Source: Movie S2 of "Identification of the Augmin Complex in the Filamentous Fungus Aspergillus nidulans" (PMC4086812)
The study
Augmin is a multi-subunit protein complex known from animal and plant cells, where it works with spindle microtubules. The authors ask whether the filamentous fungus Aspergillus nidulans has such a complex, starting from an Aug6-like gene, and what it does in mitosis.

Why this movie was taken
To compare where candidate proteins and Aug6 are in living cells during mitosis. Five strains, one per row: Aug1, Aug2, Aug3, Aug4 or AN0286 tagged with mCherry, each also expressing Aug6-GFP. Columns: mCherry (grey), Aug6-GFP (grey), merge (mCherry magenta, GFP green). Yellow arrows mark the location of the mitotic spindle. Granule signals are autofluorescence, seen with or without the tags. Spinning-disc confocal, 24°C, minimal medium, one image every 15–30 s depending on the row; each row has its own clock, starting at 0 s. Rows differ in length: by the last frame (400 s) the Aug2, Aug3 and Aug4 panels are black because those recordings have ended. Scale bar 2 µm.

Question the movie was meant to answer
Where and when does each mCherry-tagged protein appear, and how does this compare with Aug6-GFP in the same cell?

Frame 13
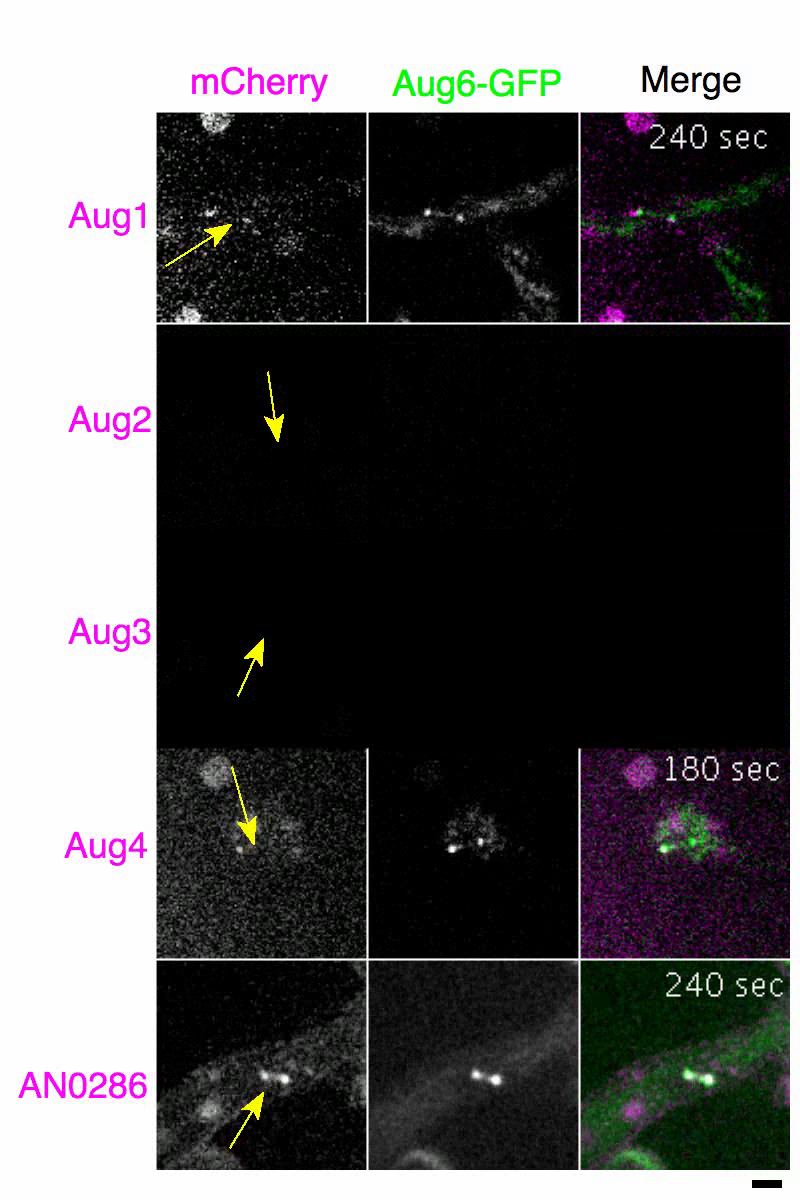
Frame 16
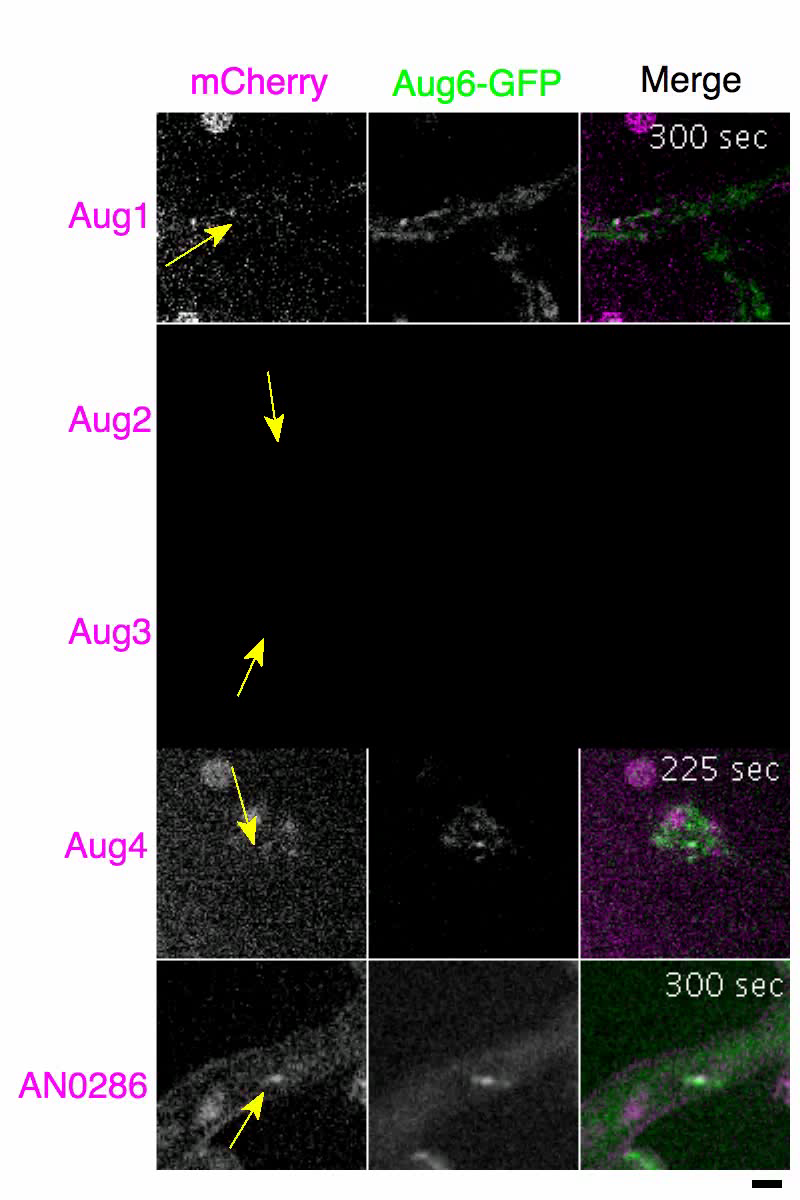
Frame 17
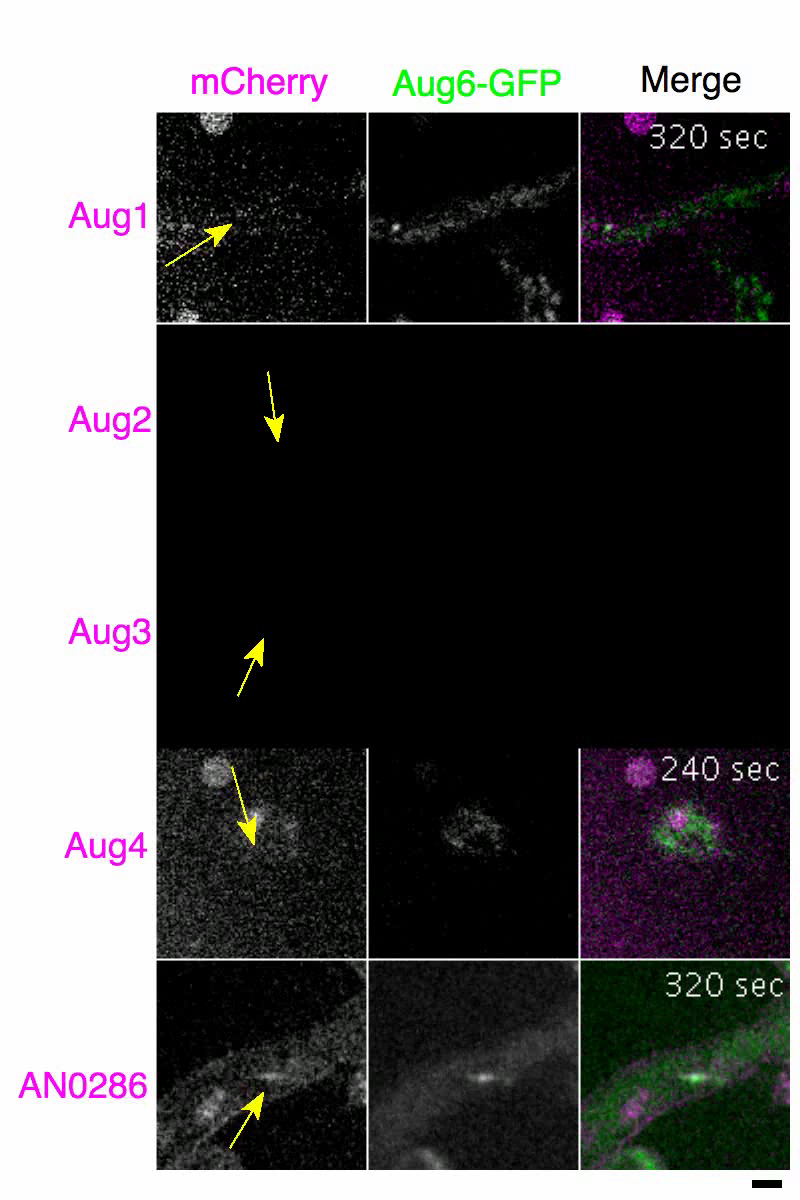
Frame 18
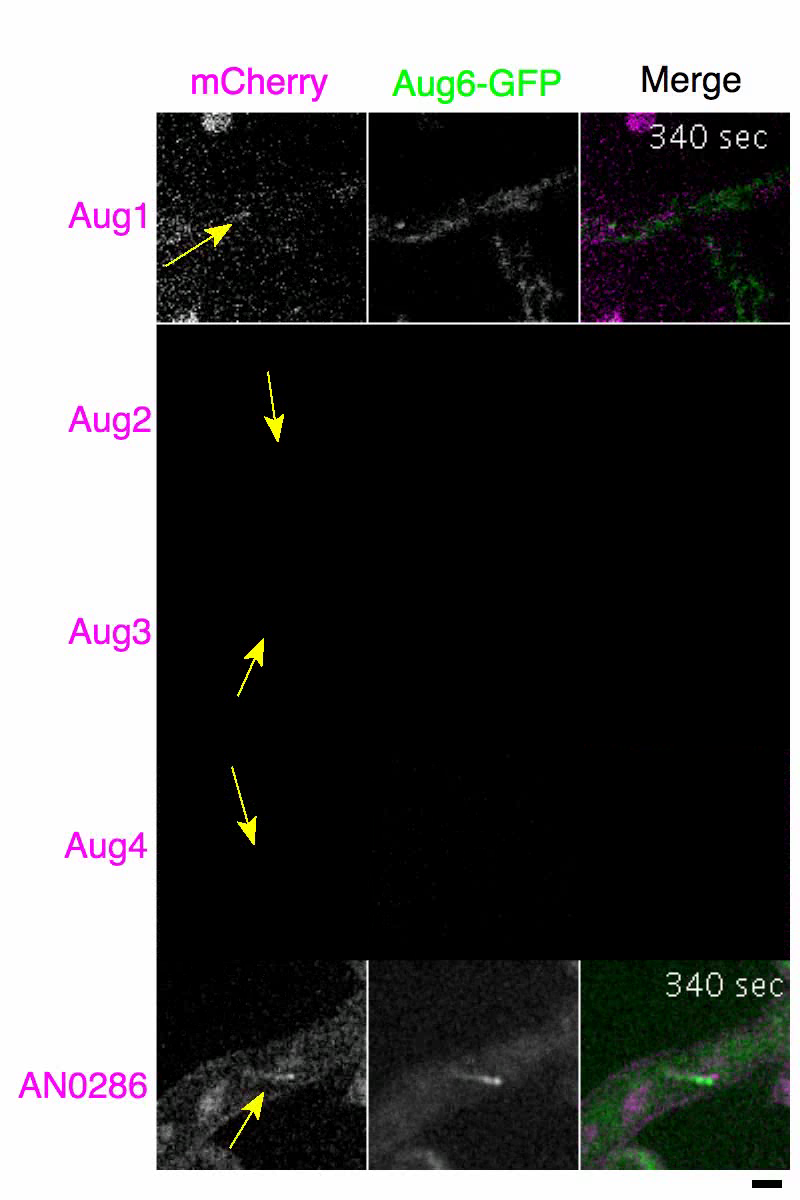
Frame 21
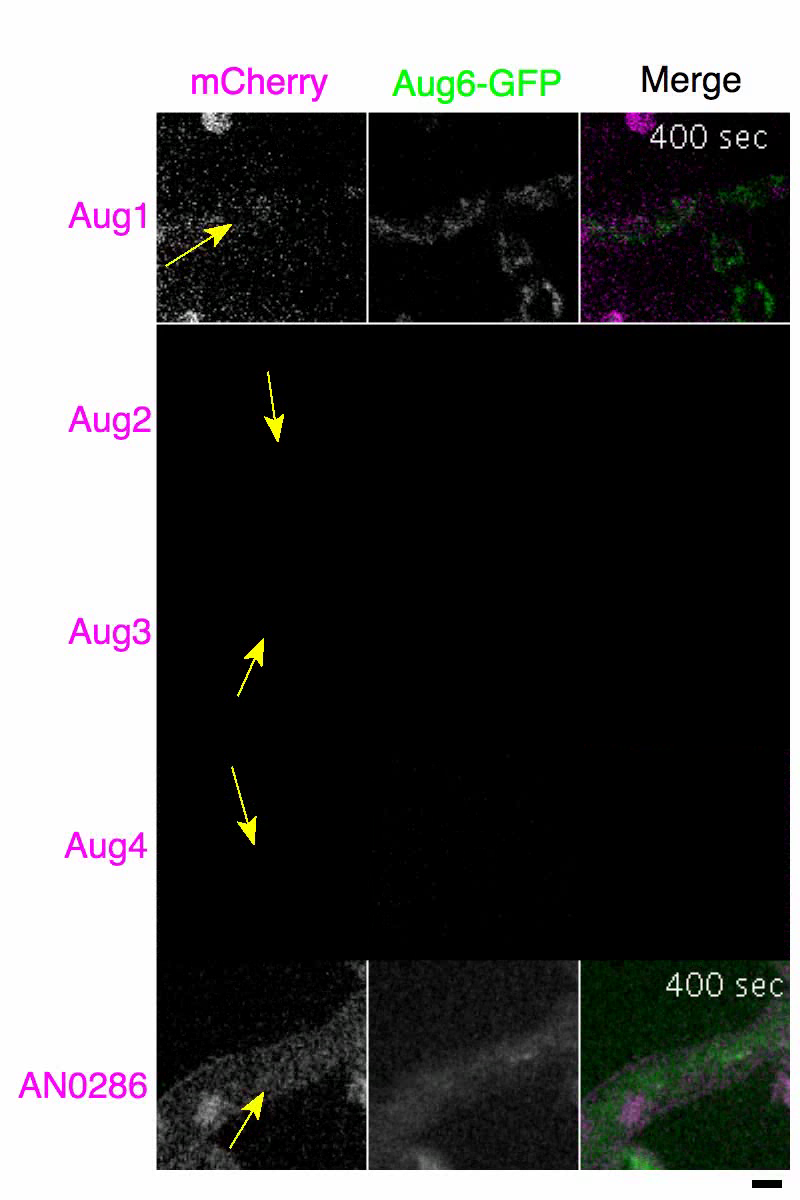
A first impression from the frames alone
Two Aug6-AN0286 foci convert to one uneven streak and then to spots over a longer line. Two foci about 1.5 µm apart persist to 260 s, become a bar at 280 s, and then a streak of about 3 µm with its peak first near the middle (300-320 s) and then toward one end (340 s). At 380 s Aug6 lies in several weak spots over about 4.5 µm. AN0286 follows the streak. This suggests movement from poles onto elongating microtubules, possibly followed by fragmentation or patchy release, rather than simple loss from poles as in the companion recording. Tilt or rotation in three dimensions could produce part of it.

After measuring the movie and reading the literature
Fungal augmin: pole spots become streak, then dots
In one of six filmed fungal spindles, two bright pole spots of the protein Aug6 are replaced by a streak and then a row of dots as the spindle lengthens; the paper already shows the streak and dots, but whether Aug6 really leaves the poles for the middle cannot be told from this single-plane film.

Two tests that the movement claim needs, a depth series and a pole or tubulin marker in this strain, do not exist, and the bar without poles is one spindle. Of five rows in Movie S2 plus Movie S1, only this one shows it (1 of 6).

What is seen is clear. At 260 s Aug6, a subunit of augmin, marks two spots 1.5 µm apart. At 280 s one bar replaces them; at 300 and 320 s a streak peaks near the middle, at 340 s near one end, and at 380 s four dots lie over 4.5 µm. In the first 20 s the ends fall from about 150 to 50 while the middle rises from 56 to 99. AN0286 follows to 320 s, but is lost in noise by 380 s. Saturation, repeats and cytoplasmic bleaching do not explain it.

What it means is open. In favour of focus or tilt, the total falls, nearly vanishes at 360 s and rises again at 380 s, when the two end spots are the brightest of the four. Poles are kept elsewhere: in the Aug3 row both ends stay bright to 150 s with strong signal between, and in Movie S1 Aug6 exceeds cytoplasmic variation at 27 of 28 pole observations up to 680 s, then at 0 of 14. Against tilt alone, my simple model could not give so bright a middle with so much total signal, the hypha's edges stay equally sharp and the spindle does not broaden. I had cited a dip at one Movie S1 pole as a focus effect; γ-tubulin stayed there, so I withdraw that. The Aug1 row hints at a small shift to the middle as its ends fade. Real movement thus remains possible, at about 25-30%; a mixture of patchy microtubule binding and poles partly out of plane is my leading reading, at about 50%.

The paper already shows most of this. Figure 1C gives two anaphase images, poles with a streak and then a row of dots over a longer spindle, and the caption reports weak puncta along spindle microtubules. The text does not mention a bar without poles, and no other figure shows Aug6 in this phase for the AN0286 strain. The nearest other paper that I opened reports augmin acting on the anaphase central spindle in fly mitosis. My searches found no other imaging of augmin in a fungus. What is left as new is a brief, single-cell event whose cause is untested.

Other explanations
1. Real transfer from poles to the middle of the spindle, then patchy release: about 30%. For: the middle rises from 56 to 99 as the ends fall from about 150 to about 50 in 20 s, with 75% of total signal kept. In the Aug1 row the middle also rises weakly (21, 29, 41) as ends fall (175/175 to 123/122) at 200-240 s. Against: ends brightest again at 380 s; poles kept in the Aug3 row, Movie S1 and Figure 1C.

2. Tilt or defocus alone: about 12%. For: rebound at 380 s, and a peak that jumps from middle to end. Against: model mismatch and steady hyphal edges.

3. New Aug6 binding in the middle plus independent loss at poles, no transfer: about 6%. Total intensity in one plane cannot separate this from 1.

4. Bleaching, saturation, display scaling: about 2%. Cytoplasm 48.3 at 0 s and 47.1 at 280 s. A neighbouring bright object softens late (edge gradient 8.8 at 260 s, 8.4, 9.6, 7.9, 7.2, 6.2, 5.5 at 380 s), so slow drift of that object or focus is possible, mainly after 320 s.

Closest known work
PMC4086812 (source, opened): nearest. Same protein and organism; poles, streak and row of spots in anaphase, Figure 1C. Differs: poles stay marked; no bar without poles.
PMC3681601 (opened, passages): in Drosophila mitosis augmin is uniform on the metaphase spindle and raises central-spindle microtubule density in anaphase; pole-enriched in oocytes. Differs: no pole-to-middle switch.
PMC2958471 (tried, not in the open collection): anaphase central spindle assembly; title only.
PMC9640188 (search hit, not opened): augmin and bridging fibres in human cells.
Left as new: only the brief pole-free bar in one spindle.

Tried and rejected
- Tophat total with a fixed threshold was dominated by background (20k at 0 s, no spindle); replaced by a noise-scaled threshold that finds nothing at 0 s.
- First null for Movie S1 included the white header, giving 0 of 28 above it; redone inside the panel, 27 of 28.
- My earlier use of the Movie S1 dip as support for defocus is withdrawn: one pole's Aug6 falls 162, 92, 73 and returns to 137 (620-680 s) while γ-tubulin stays 233, 219, 196, 218. γ-tubulin is near saturation, so this cannot decide focus and may be a real or noise-driven Aug6 change.
- Aug1 row segmentation picked up cytoplasm, and Movie S3 lengths caught the image edge.
- The 100 s length in a check includes a stray blob.
- The tilt model assumes a uniform bridge, rigid spindle and one depth response; it limits simple tilt only.

